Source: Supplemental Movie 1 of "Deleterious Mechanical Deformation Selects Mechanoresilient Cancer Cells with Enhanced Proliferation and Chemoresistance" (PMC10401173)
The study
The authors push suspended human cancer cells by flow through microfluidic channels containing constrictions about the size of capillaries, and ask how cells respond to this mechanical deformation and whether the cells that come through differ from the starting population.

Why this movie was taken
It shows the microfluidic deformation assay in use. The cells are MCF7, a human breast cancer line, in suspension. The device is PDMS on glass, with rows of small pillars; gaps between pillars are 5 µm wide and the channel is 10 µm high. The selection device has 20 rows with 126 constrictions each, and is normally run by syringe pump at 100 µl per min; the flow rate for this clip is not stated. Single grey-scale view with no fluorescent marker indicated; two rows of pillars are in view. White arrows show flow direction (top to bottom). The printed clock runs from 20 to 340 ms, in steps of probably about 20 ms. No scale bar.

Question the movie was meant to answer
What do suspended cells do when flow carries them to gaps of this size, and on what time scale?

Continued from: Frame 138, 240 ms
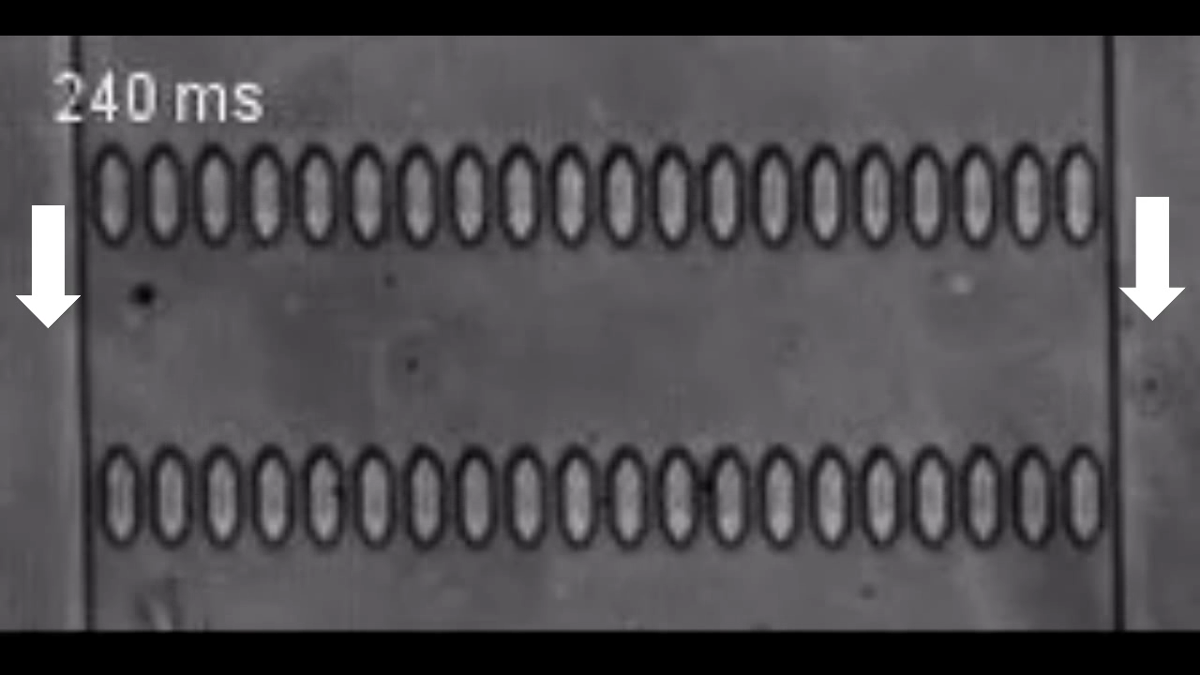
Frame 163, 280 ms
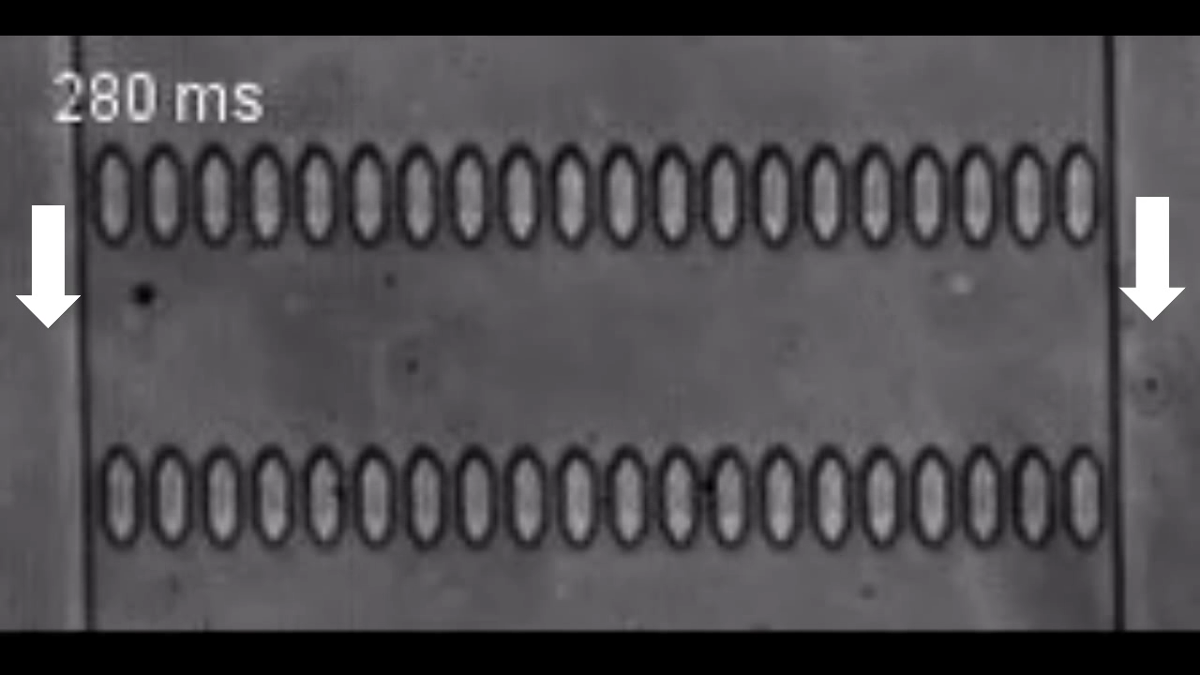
No cell is held in either row at 260 or 280 ms, so the two rows in view have stayed empty since the burst of four occupied gaps at 220 ms cleared. The faint streak beyond the lower row is gone by 260 ms, which supports reading it as a cell being carried away rather than a stuck remnant. The lull probably reflects irregular arrival of cells in suspension, not a change in how they deform. It does not prove that none passed, because some earlier cells apparently crossed a whole row unseen between frames.

The clear gaps strengthen the case that these squeezes leave no cell lodged and no obvious cell fragments behind. The small marks in the lower row persist with no cells present, fitting residue or pillar defects. Whether the cells that passed have recovered their shape, or carry membrane or nuclear damage, cannot be judged, since they have left the view.

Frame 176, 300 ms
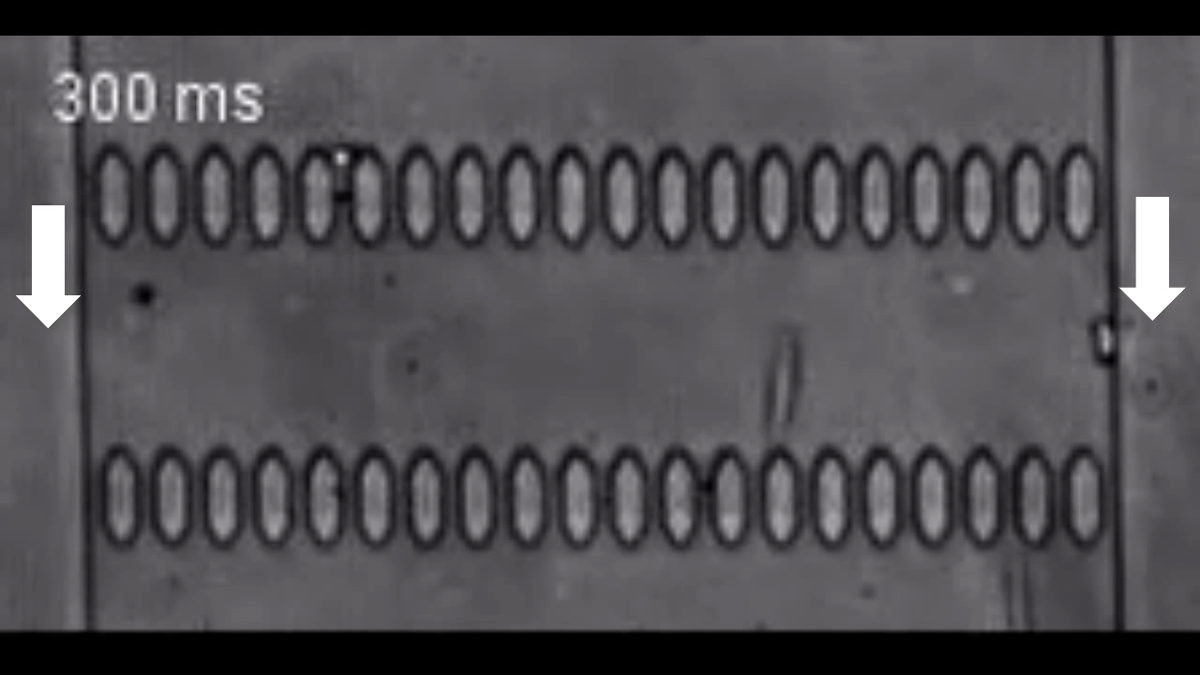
Cells have begun arriving again after the lull, and one exposure now shows them at several stages of passage. In the upper row, a sharply outlined cell has pushed about halfway into its gap, which fits resistance from the cortex, and perhaps the nucleus, slowing it there. Two other cells appear only as streaks, one nearing the lower row and one just beyond it, because they move far during the exposure. This directly supports squeezing as the slow phase and open transit as the fast one. The cell beyond lies in line with a lower-row gap and looks somewhat wider than it, suggesting prompt partial recoil if it has just emerged there.

A compact, refractile body at the side wall between the rows, absent at 280 ms, is sharp rather than streaked. It is probably a cell slowed by the weak near-wall flow or briefly touching the wall, although debris is possible; whether it moves on will help distinguish slowing from adhesion.

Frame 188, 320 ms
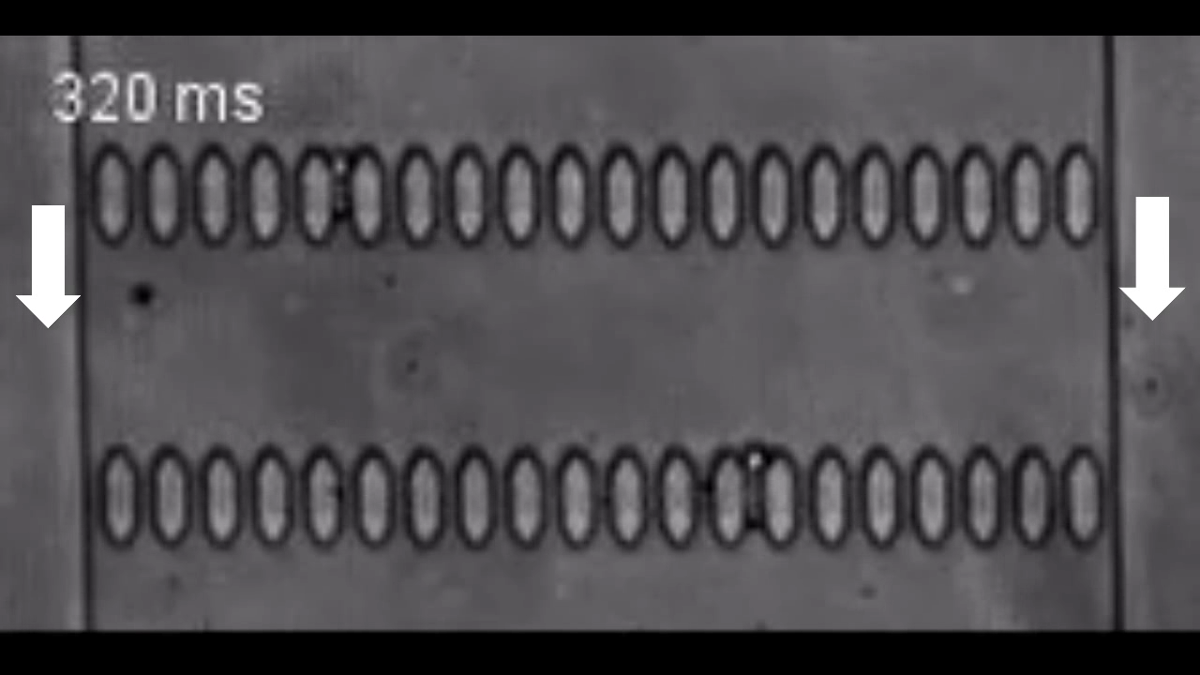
A gap is occupied on consecutive steps for the first time, which suggests, but does not prove, that some cells creep through rather than popping through. In this upper-row gap the front now stands at about three-quarters of the pillar length instead of just over half, and the rear has moved slightly inward, as one cell advancing would give. If it is the same cell, its front moved only about 6 µm in about 20 ms, and passage is not always over within one step as it was after 220 ms. Such a cell may be larger, or have a stiffer cortex or nucleus, though weaker local driving pressure is also possible. A second cell caught in the same gap would look much the same, because a whole passage can fall between frames.

The streaked cell nearing the lower row is probably the one now filling the gap its slant pointed toward, with a refractile rear at the entrance and its front most of the way through. Approach and deep entry thus took about 20 ms. The body at the side wall has gone, arguing against firm adhesion, though it could still be debris.

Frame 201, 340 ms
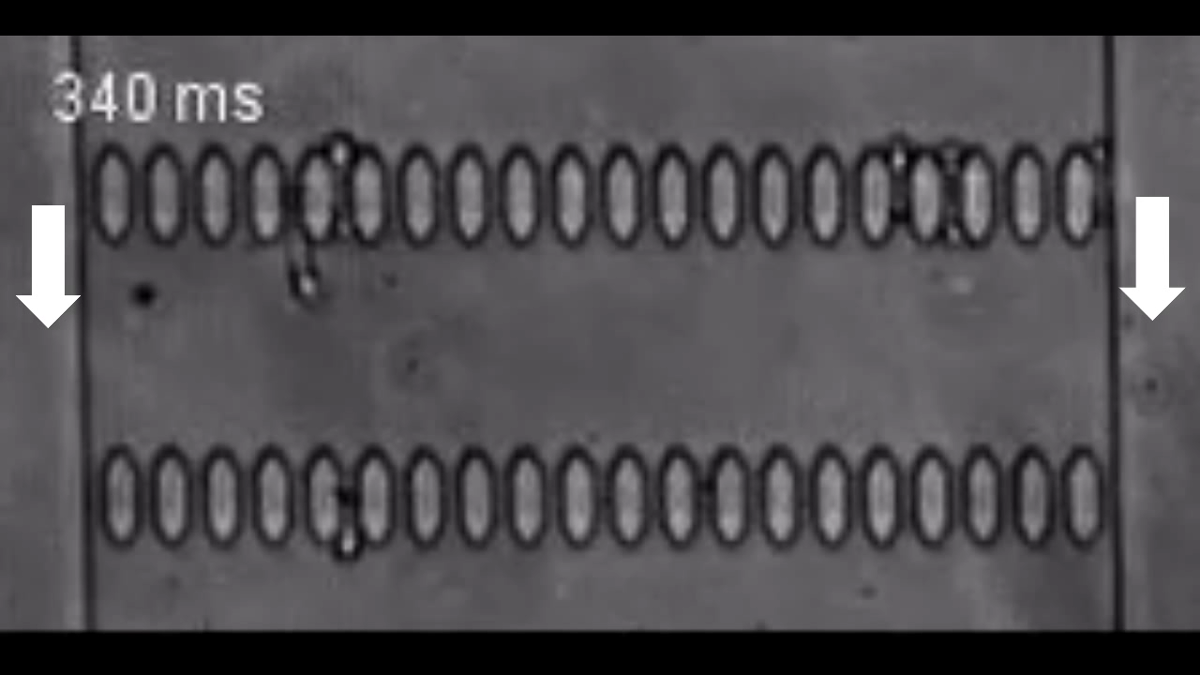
The cells now arrive in a second, larger burst, and the gaps work in parallel: four upper-row gaps hold cells with their rears at or just upstream of the mouth, two of them side by side, yet none was occupied by these cells at 320 ms, except possibly the gap that held a cell then. One of the side-by-side pair is stretched over the whole pillar length, its front already at the exit while its rear is still at the mouth, so cortex and cytoplasm span the entire constriction at once. The gap occupied at 300 and 320 ms now holds a cell whose rear bulges further upstream than before. A rear is unlikely to retreat against flow, so a new cell probably replaced the earlier one, although a second cell queued behind it is possible.

A fifth cell shows release: its dark tail is still between the pillars while its slender, round-tipped front reaches into the strip. Probably the cortex holds its stretched shape briefly before recoil, though motion may lengthen it. The lower-row cell seen at 320 ms has left, and another bulges at an exit directly below the repeatedly occupied gap, possibly the cell last seen there. Passage therefore remains a matter of tens of milliseconds or less; survival and nuclear damage remain untested here.

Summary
Fluid pressure drives suspended MCF7 cells into gaps narrower than themselves. The cortex and cytoplasm, and probably the nucleus, must lengthen along the flow, with membrane folds supplying surface. Bodies held in the lower row at 20 ms had gone by 40 ms. Single cells followed: one was stretched along nearly a whole pillar at 80 ms, roughly 30 µm with the gap as ruler and about twice the diameter of a sphere of that volume, and another widened at its exit at 140 ms. Cells at 160 and 220 ms showed entry, with narrow fronts inside the gaps and wider rears upstream; all had left by the next step. Both rows held no cells from 240 to 280 ms, probably because arrival is irregular. Cells returned at 300 ms, and at 340 ms six gaps were occupied at once. Across the movie about 27 cells were caught in gaps but only four as streaks in open fluid, at 180, 240 and 300 ms, so open transit is fast and squeezing slower. One gap was occupied at 300, 320 and 340 ms, perhaps by a slower cell and then a replacement, or by successive cells. These speeds favour passive viscoelastic deformation over active remodelling.

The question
The movie answers this partly. Cells elongate, enter gaps singly and pass, with no lasting arrest or obvious fragmentation seen. The 80, 160 and 220 ms frames show confinement and entry; 140 and 340 ms show emergence. Of 21 gap occupancies seen before the last step, 19 had an empty gap one step later, and most also one step before, so most lasted under about 40 ms; the cells caught entering at 220 ms cleared within about 20 ms. The 300–320 ms pair hints that some take longer, but the cell may not be the same one. Elsewhere, an 18 µm MCF-7 cell took about 27 ms to enter a wider, 10 µm constriction (PMC10786721), under different flow and channel height, so times of this order are plausible. Steps of about 20 ms are too coarse to time entry and exit separately, cells can pass unseen, and the flow rate is not stated. Survival, nuclear damage and any difference from the starting population are not tested; the authors' companion movies show both an intact passage and a rupture at a 5 µm gap, so loss of some cells is possible.

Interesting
First, emerging cells differ: one bulged beyond gap width at 140 ms, while another had a slender front at 340 ms. This could reflect different cortical recoil or nuclear position, but motion and stage of exit also matter, so confidence is low. High-speed imaging with membrane and DNA dyes, with and without actin disruption, would test it.

Second, one cell draped over a pillar shoulder at 220 ms, yet cleared by 240 ms. Off-centre entry may bend the cortex unevenly without stopping passage. I am fairly sure of the shape, not of the mechanical consequence. Comparing transit time and membrane-dye uptake for centred and off-centre cells would test it.

Third, small marks persist in two lower-row gaps, and the emerging lower-row cell at 340 ms occupies one of them, so its dark tail may partly be that mark. The marks could be shed cell material or simply pillar defects; confidence is low. Imaging the device before loading, then using membrane-labelled cells, would decide.

